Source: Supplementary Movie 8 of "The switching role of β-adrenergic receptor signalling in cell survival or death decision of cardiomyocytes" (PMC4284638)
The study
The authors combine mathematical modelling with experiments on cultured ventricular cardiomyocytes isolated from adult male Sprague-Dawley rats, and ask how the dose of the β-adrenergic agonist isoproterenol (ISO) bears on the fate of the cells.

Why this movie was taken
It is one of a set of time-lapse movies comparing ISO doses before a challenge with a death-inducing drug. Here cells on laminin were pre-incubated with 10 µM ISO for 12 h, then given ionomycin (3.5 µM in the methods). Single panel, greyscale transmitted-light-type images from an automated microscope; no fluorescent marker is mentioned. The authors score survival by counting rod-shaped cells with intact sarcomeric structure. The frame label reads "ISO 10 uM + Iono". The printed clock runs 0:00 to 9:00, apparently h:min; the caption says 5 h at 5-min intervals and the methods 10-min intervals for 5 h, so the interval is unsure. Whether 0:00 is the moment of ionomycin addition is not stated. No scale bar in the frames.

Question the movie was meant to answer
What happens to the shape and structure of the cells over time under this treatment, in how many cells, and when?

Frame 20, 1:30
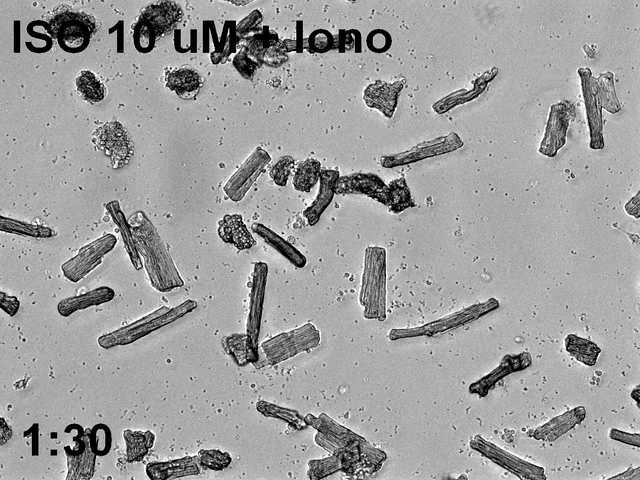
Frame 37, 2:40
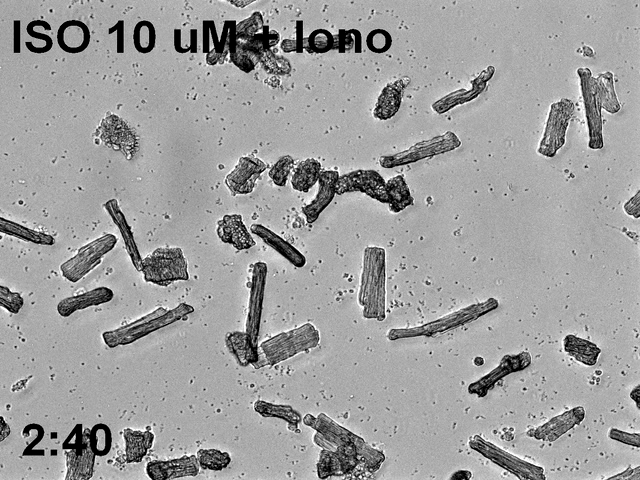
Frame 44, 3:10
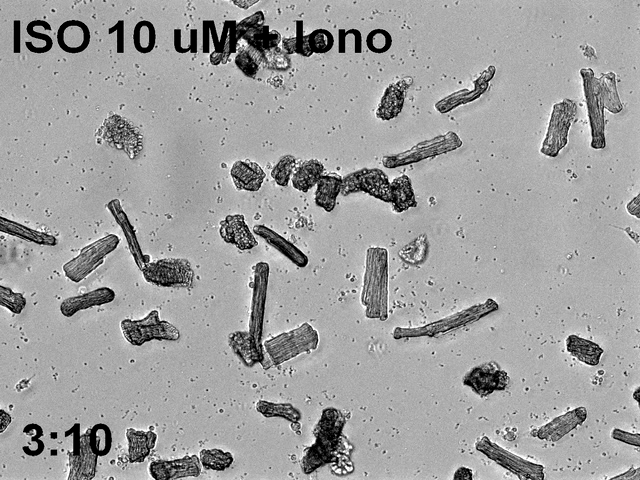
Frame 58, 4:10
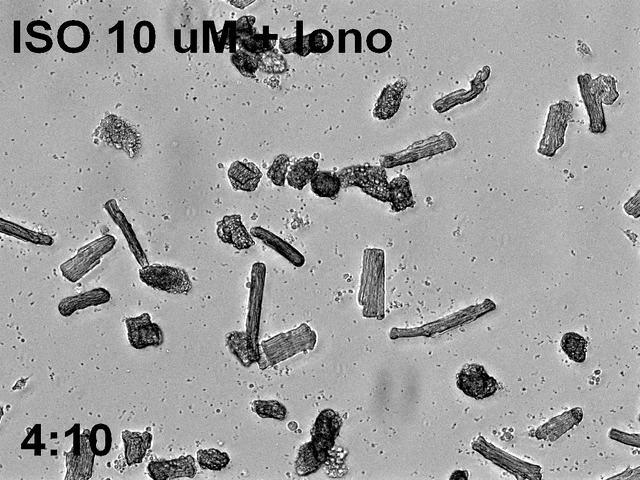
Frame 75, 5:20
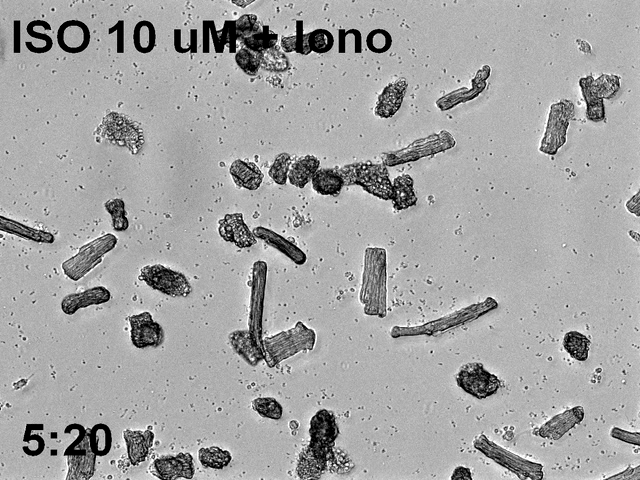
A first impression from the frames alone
Contracture that stops partway and holds for hours. The rod loses about a seventh of its length around 1:30, with a frayed upper end and a middle briefly out of focus. It then keeps that length and its lengthwise texture to 9:00, while neighbours with similar partial shortening (the staged upper-right rod, the lower-right rod) go on to collapse. Contracture is usually treated as self-reinforcing, so an arrested state suggests that one segment locked or a membrane leak resealed while calcium and ATP control recovered elsewhere. The arrest is seen; the cause is inference.

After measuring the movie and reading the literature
Heart cell's sudden shortening never really stopped
One heart muscle cell shortened abruptly by about an eighth, but instead of holding that length it kept shrinking slowly and evenly for seven and a half hours, as many neighbouring cells did without any sudden step.

What cannot be tested comes first: sarcomeres are not resolved in this file, and there is no calcium, ATP or membrane dye. The cause of the shortening is therefore open. What can be tested is whether the rod stopped shortening, and it did not.

The movie contains 55 distinct images 10 clock-minutes apart. Up to 1:20 the rod is steady at about 75 px. By 1:30 it has lost about an eighth of its length, and after a small rebound it sits near 66 px. The drop is about twenty times the pre-step scatter and nearby debris did not move, so the step is real.

From then on the rod shortens almost linearly to 59.5 px at 9:00, at the same rate in both halves, for a total loss of about 20% by two independent methods. Landmarks along it converge as expected for one uniform strain of about 11%, which argues against a single locked segment. Width grows and lengthwise texture fades. A resealed leak predicts a plateau or relengthening; only the first small rebound points that way.

The briefly blurred middle is probably not a contracting segment. It spills beyond the cell outline, and one image earlier an out-of-focus object floated beside the rod. A knock by debris is possible, but contact was not captured.

Nor does the slow phase make this cell special. Among rods whose landmarks could be followed, 11 of 17 in the three ionomycin movies shortened by 8% or more (4 of 6 here, target included; 3 of 5; 4 of 6), against 0 of 3 in control. The control sample is small, a fourth control rod reached 11.7% with a poor fit, and no H2O2 rod could be followed, so dependence on ionomycin is likely but not established. Two other rods in this field crept by 13-15% and then collapsed. In the 10 nM movie one cell stepped by 11%, stayed there, and rounded up 80 min later. The present rod fits a cell still on its way when filming ended. The full sequence of step and hours of creep was found in 1 of about 37 cell tracks.

The paper scores only survival. This rod is visible in both Fig 4h panels, undiscussed; the supplementary text searched has nothing on it. The nearest paper opened, PMC12325465, already describes limited contracture with rod shape kept in the rigor type. PMC8484475 describes slow shortening before collapse. Only the time course in one cell is new. The step is real, the arrest is not, and the rest is ordinary, incomplete contracture.

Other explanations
These overlap, so they need not sum to 100%.
1. Arrest or rescue (a segment locks, or a leak reseals and calcium control recovers): about 4%. For: small rebound from 63.5 to 66 px just after the step. Against: no plateau, uniform strain, texture decay.
2. The step was triggered when floating debris or a dead cell struck the rod: about 35% as the trigger, compatible with the best explanation. For: blurred floating object beside the rod one image earlier, and blur beyond the outline at the step. Against: contact is not seen at 10-min sampling; the other stepping cell had no debris noted.
3. Tilt, fold or partial detachment rather than shortening: about 10% for the step, under 5% for the creep. For: the one-image blur, the rebound, and loss of projected area of about 7%. Against: both ends move inward, width grows, outline back in focus, uniform later strain.
4. Segmentation, drift or focus artefact: under 3% for the step (about 9 px against 0.4 px noise). Such glitches occur elsewhere: the 8.5% 'step' of ionomycin rod (143,204) is not visible by eye.
5. Ordinary slow shrinkage of cultured rods unrelated to ionomycin, for the creep: about 15%. Only 3 control rods could be tested well (0 to -4%), plus one poor fit at -11.7%.
6. Cell died at the step and froze: about 5%. A frozen cell should not go on shortening; passive shrinkage after death is not excluded.

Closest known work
Nearest: PMC12325465 (opened), a review: rigor-type contracture gives less pronounced shortening and cells typically keep their rod shape, unlike calcium-overload contracture. Same: partial shortening with rod shape kept. Differs: ischaemia and reoxygenation. Left as new: only the time course, one abrupt step then hours of uniform creep, in one cell under ionomycin.
PMC8484475 (opened): myotoxin on rat cardiomyocytes; slow shortening with rising calcium before abrupt hypercontraction, partial shortening when myosin is inhibited. Differs: minutes, toxin, collapse.
PMC13705572 (opened): time to hypercontracture varies more than two-fold among individual rat cells at one toxin dose. Differs: no partial state lasting hours.
PMC9665944 (opened): electroporated rat myocytes recover or round up depending on dose. Differs: electrical, 20 min.
PMC12872633 (opened): defines contracture by the time minimum length is reached; no partial single-cell course in the passages read.

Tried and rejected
Sarcomere length by axial power spectrum: no peak, so the reader's proposed test cannot be done on this file. The Fig 4h scale bar gives roughly 0.7 µm per px and so about 53 µm for this rod, short for an adult rat cell; micrometres are not used. A stage or medium disturbance at 1:30 was considered: several upper-left cells vanished or rounded up in the same interval, but debris near the rod stayed put. Main 'track' (176,185) discarded: background shading, not a cell. Apparent steps in two ionomycin-only rods discarded as outline glitches. The two length methods disagree for some rods: (143,204) is -18.5% by outline and -10.0% by landmarks; (284,374) -6.2% and -8.4% (its outline track ended early). Landmarks were lost in 8 of 14 rods of this movie and all 5 H2O2 rods or failed the fit limit, mostly in cells that collapsed, so the 11 of 17 count leans towards cells that did not collapse. Searches on rigor, calcium overload, membrane injury and stepwise shortening gave no closer match.

